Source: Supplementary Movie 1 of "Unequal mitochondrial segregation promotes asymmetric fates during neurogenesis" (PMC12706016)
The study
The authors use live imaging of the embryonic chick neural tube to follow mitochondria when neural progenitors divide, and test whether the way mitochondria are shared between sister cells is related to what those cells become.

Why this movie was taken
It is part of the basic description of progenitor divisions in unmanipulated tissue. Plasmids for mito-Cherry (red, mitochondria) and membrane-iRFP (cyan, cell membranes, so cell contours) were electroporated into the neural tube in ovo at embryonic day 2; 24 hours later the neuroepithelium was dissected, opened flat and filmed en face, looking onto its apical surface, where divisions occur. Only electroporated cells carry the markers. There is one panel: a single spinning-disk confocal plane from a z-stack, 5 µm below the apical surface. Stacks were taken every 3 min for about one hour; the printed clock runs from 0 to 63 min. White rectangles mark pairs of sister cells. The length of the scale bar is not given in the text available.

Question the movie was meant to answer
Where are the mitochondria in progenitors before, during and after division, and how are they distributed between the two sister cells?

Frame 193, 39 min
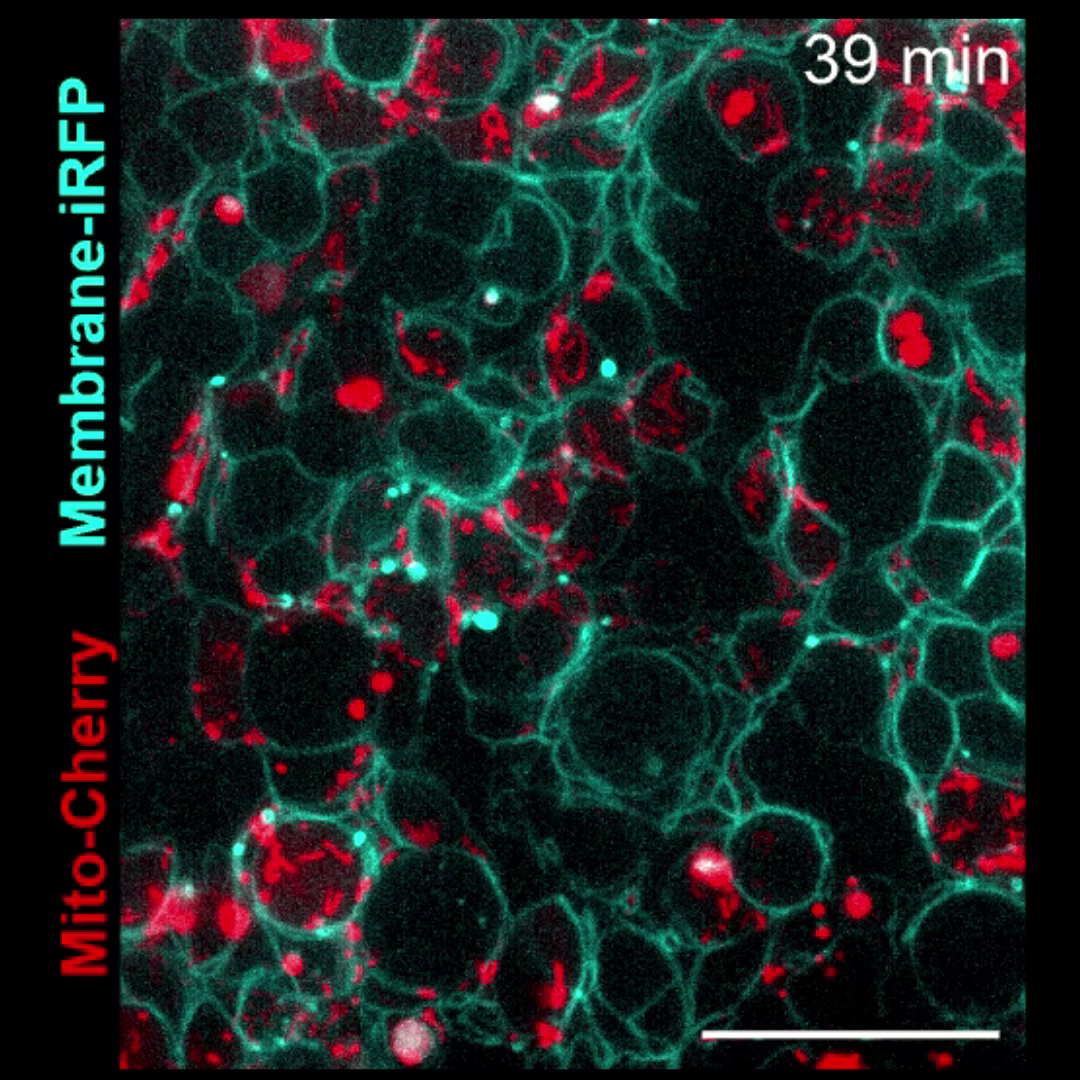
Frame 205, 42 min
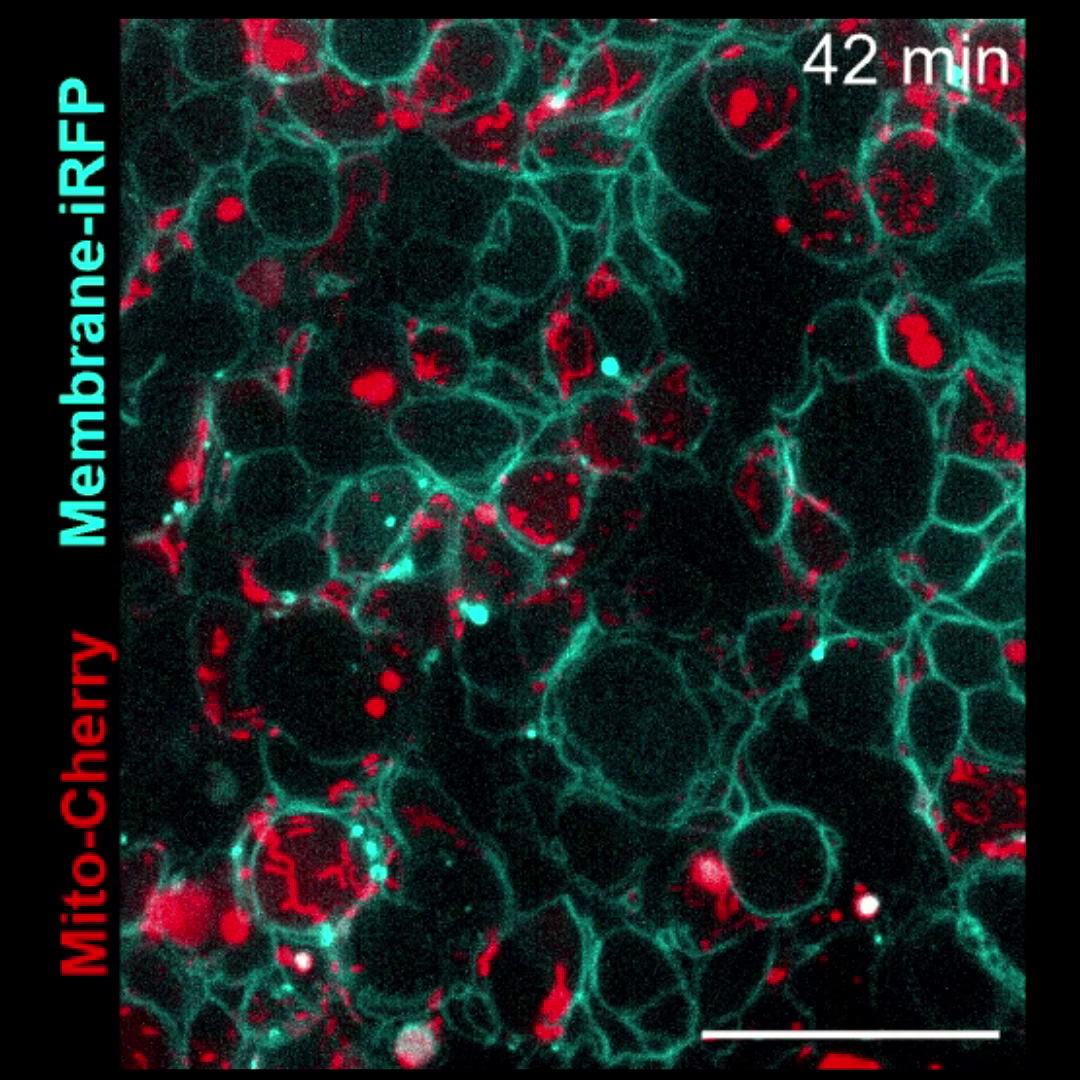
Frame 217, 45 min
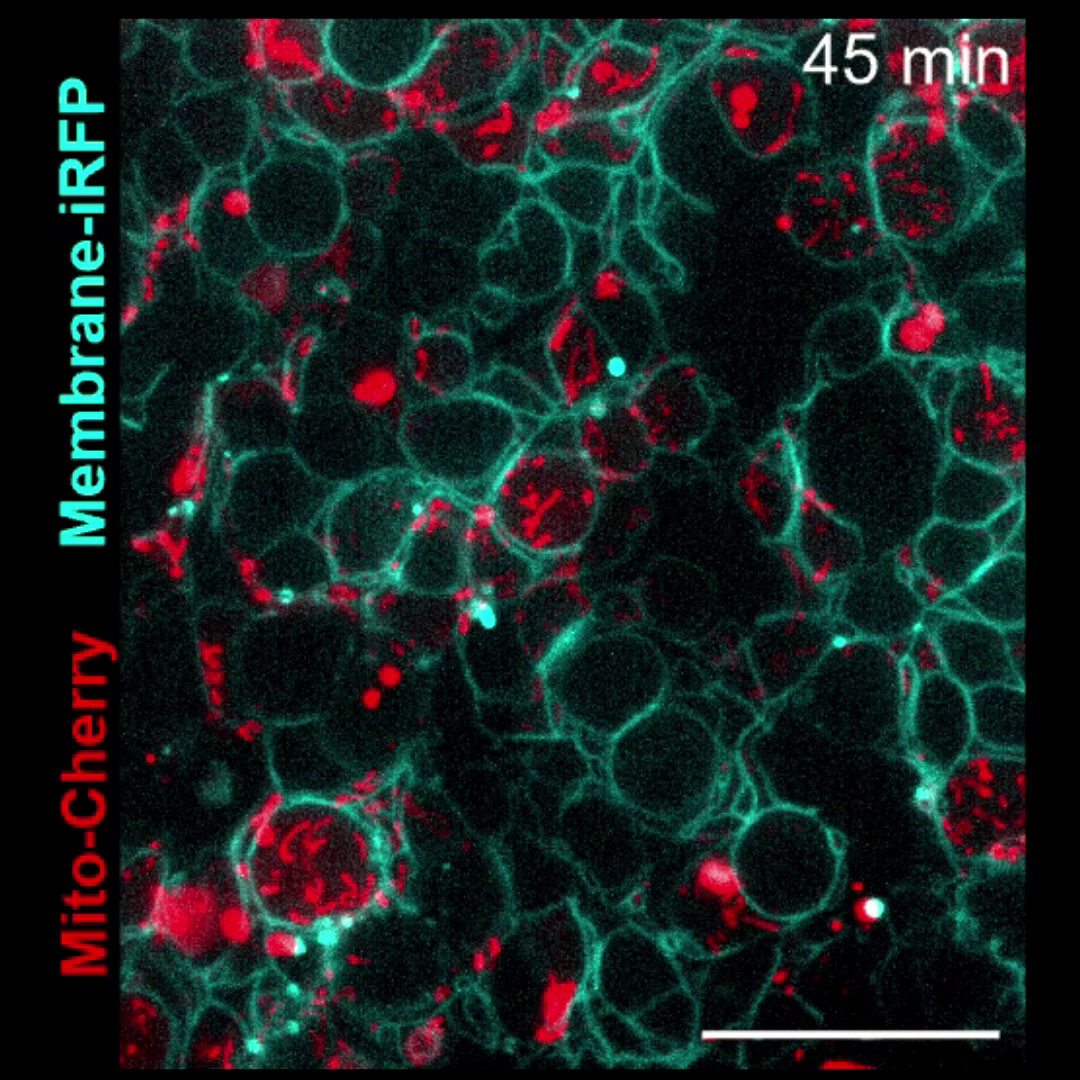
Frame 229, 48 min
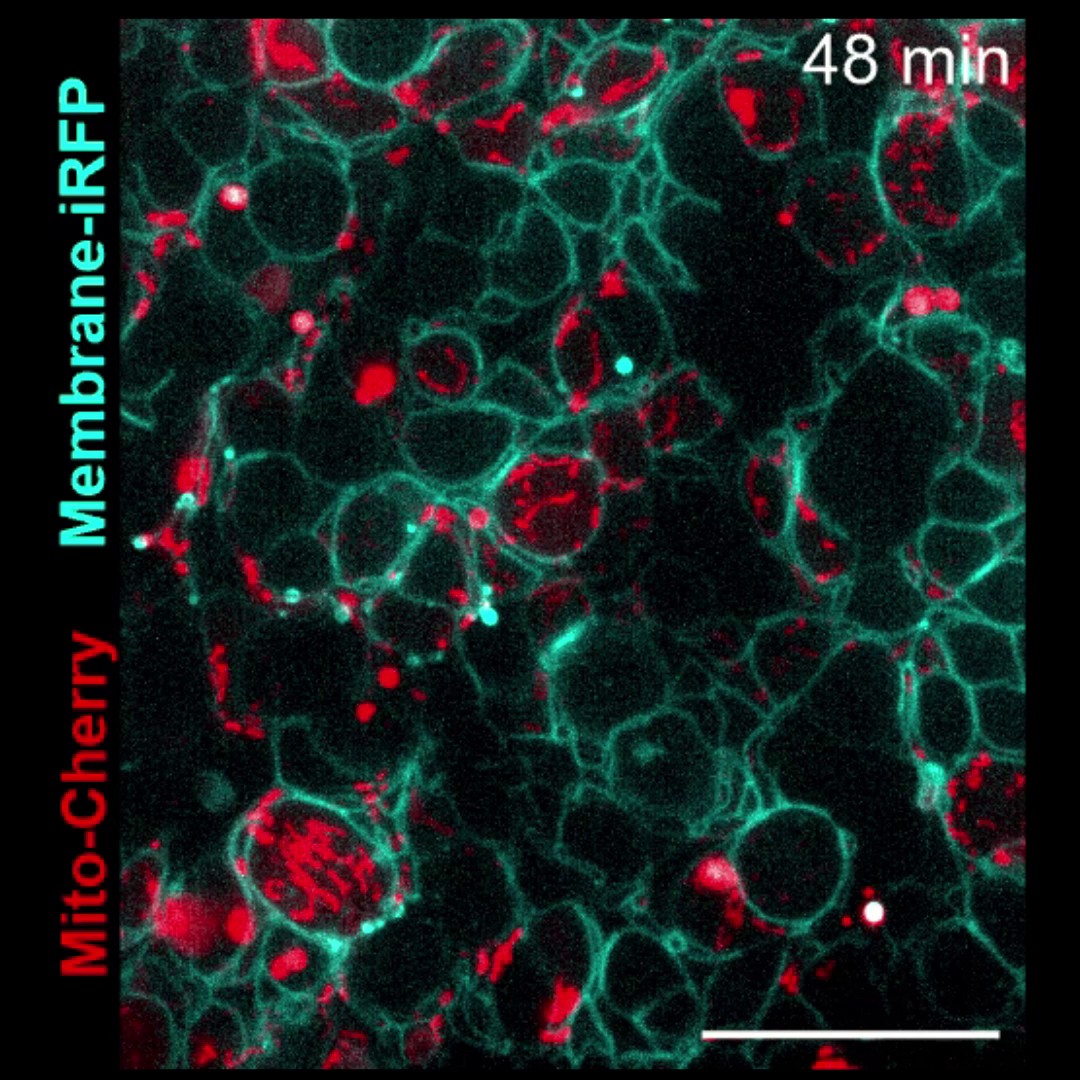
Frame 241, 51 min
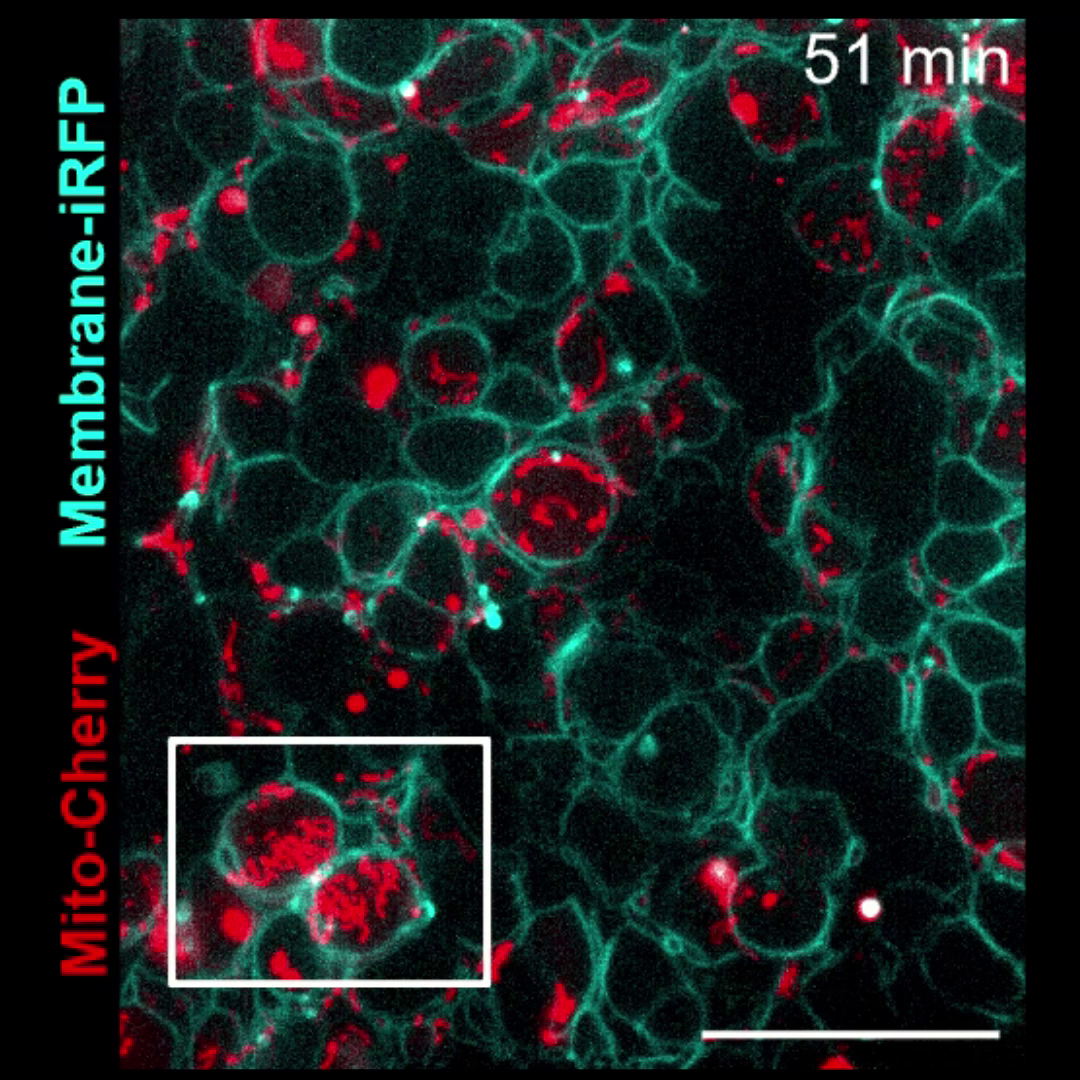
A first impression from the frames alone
Mitochondria become dense and line up along the division axis within 3 min, just before cleavage. At 42 min the section holds a few long, angular mito-Cherry threads, and at 45 min shorter curved pieces nearer the rim. At 48 min, as the contour turns oval, the middle fills with many threads, mostly parallel to the long axis. The furrow then cuts across them by 51 min. Rim-to-centre filling recurs in other cells here, but clear axial alignment is best seen in this one. Mitochondria may be pulled in along midzone microtubules, or carried by cytoplasmic flow as chromosomes part (both inference). Threads that bridge the cleavage plane could make both sisters inherit mitochondria without counting. In HeLa cells mitochondria are drawn to the equator along microtubules after anaphase onset; aligned long threads being cut by the furrow in neuroepithelium would be a further step.

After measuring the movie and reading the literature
Mitochondria fill and line up before one cleavage
In one of four measured divisions of chick neural progenitors, mitochondria filled the middle of the imaged slice within three minutes and pointed along the division axis just before the cell was cut in two; the other three showed no such alignment, and the cause is untested.

The axial alignment is in 1 of 4 measured divisions, in one image of one plane. The test that would decide what it means, the z-stack of this cell with chromosomes and microtubules labelled, cannot be run from the movie.

A progenitor at the lower left of Supplementary Movie 1 is round at 45 min, oval at 48 and two cells at 51. Between 45 and 48 min mean mito-Cherry in the central half of its section rises from 90 to 137 grey levels, while the rim half stays at 94 and 93. Order along the later sister axis rises from 0.10 (-0.25 to 0.57) to 0.60 (0.47 to 0.71) in the centre, and from -0.16 to 0.45 over the whole inner section. There is no saturation, gain step or splice.

Several results go against a wider claim. The other three divisions give -0.12, -0.16 and -0.25, the last in a dim cell at the frame edge. The same measure gives 0.37 in the central cell 15 min before its division. The lower-left cell had equally high red at 30 min, when its section was small. Fig. 1b's anaphase cell has no strong single direction by eye. Movie 7's control anaphase has some axial strands by eye, but the measure there found none and is unusable on rendered surfaces.

The best account for this cell is ordinary anaphase redistribution: mitochondria ring the metaphase spindle at mid-height, then occupy the space between separating chromosomes. Supplementary Fig. 5 shows both stages in control progenitors with tubulin. For this cell anaphase is inferred from shape, and association with microtubules is untested. Section height is the main rival for the density rise: the section grew 19% in the same step, and although neighbouring membranes show no focus jump, a move of this cell alone remains possible. Simple stretch predicts order near 0.14, too little alone; flow stays open. Chance order in one section is also possible.

No image shows a thread being cut by the furrow, so the idea that bridging threads secure inheritance has no support here.

The source paper shows the redistribution in figures; the passages read do not name or measure axial order. Figures 2 and 3 were not opened. Equatorial gathering after anaphase onset is known in HeLa cells (PMC3749163; PMC4812650). What is left as new is one measured case of axial order in neuroepithelium. Thread angle in the authors' stacks, set against each pair's mitochondrial ratio, would settle it.

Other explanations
1. Section height through this cell (about 30% as main cause of the density rise). For: single plane; section area up 19% in the same step and up from 6,416 px at 30 min; signal as high at 30 min as at 48; in Supplementary Fig. 5a the metaphase basal level is filled while mid-height is a ring. Against: surrounding membranes correlate 0.76, 0.85 and 0.81 between 45 and 48 min, within the range of other intervals, so no stage jump; a move of this cell alone is not excluded.
2. Passive stretch as the cell elongates (about 20% as main source of the alignment). For: order appears with the aspect ratio change 1.04 to 1.38. Against: in-plane stretch by about 1.33 of random directions would give an order near (1.33-1)/(1.33+1) = 0.14 (arithmetic, simple affine model), below 0.45-0.60; order is in the centre and weak at the rim (0.22 [-0.01, 0.44]). Flow as chromosomes part is not covered by this and stays open.
3. Chance order in one section (about 20%). For: 1 of 4 divisions, and order of 0.37 and -0.44 arises in cells not dividing at that moment, with few threads. Against: the bootstrap interval and stable direction over 9 settings.
4. Gain, saturation or splice: excluded for this step.
Rivals 1 and 2 or 3 concern different parts (density, alignment) and the figures need not sum to one.

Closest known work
Nearest opened: PMC3749163 (passages), HeLa and other mammalian lines: from anaphase mitochondria gather at the equator and leave the poles, with microtubule-drug dependence. Same: poles poor, equator rich, at the matching stage. Differs: intensity profile, no thread angle in the passages read, cultured cells.
PMC4812650 (passages), HeLa: mitochondria associate with equatorial astral microtubules in cytokinesis, Miro-1 and KIF5B needed. Differs: astral microtubules; here order is central and weak at the rim.
PMC4538849 (abstract only): Miro/CENP-F, spreading to the daughter periphery at the end of mitosis. PMC4228054 (abstract only): Myo19 and symmetric sharing.
PMC12706016 (source, passages and figures above): Supplementary Fig. 5 shows mid-zone mitochondria in the same tissue.
Left as new: a measured axial thread order in one neuroepithelial cell.

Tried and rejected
Skeleton plus structure tensor merged touching threads and gave weaker order at 48 min (0.38 [0.15, 0.57] along 39 degrees); replaced by the ridge filter.
Orientation on Movie 7 renderings: control -0.23 to 0.05, CatchFire -0.23 to 0.16; visible strands were not registered, so not counted either way.
Other divisions in Movie 1 (ellipses and axes placed by eye): -0.12, -0.16 and -0.25, none positive. My first version counted three divisions and set the 24-min top-left cell aside; it was measured, is against the claim, and is now counted, with the note that it is dim and cut by the frame edge.
The 12-min boxed pair was viewed and not measured.
Threads bridging the furrow: looked for by eye, not found.

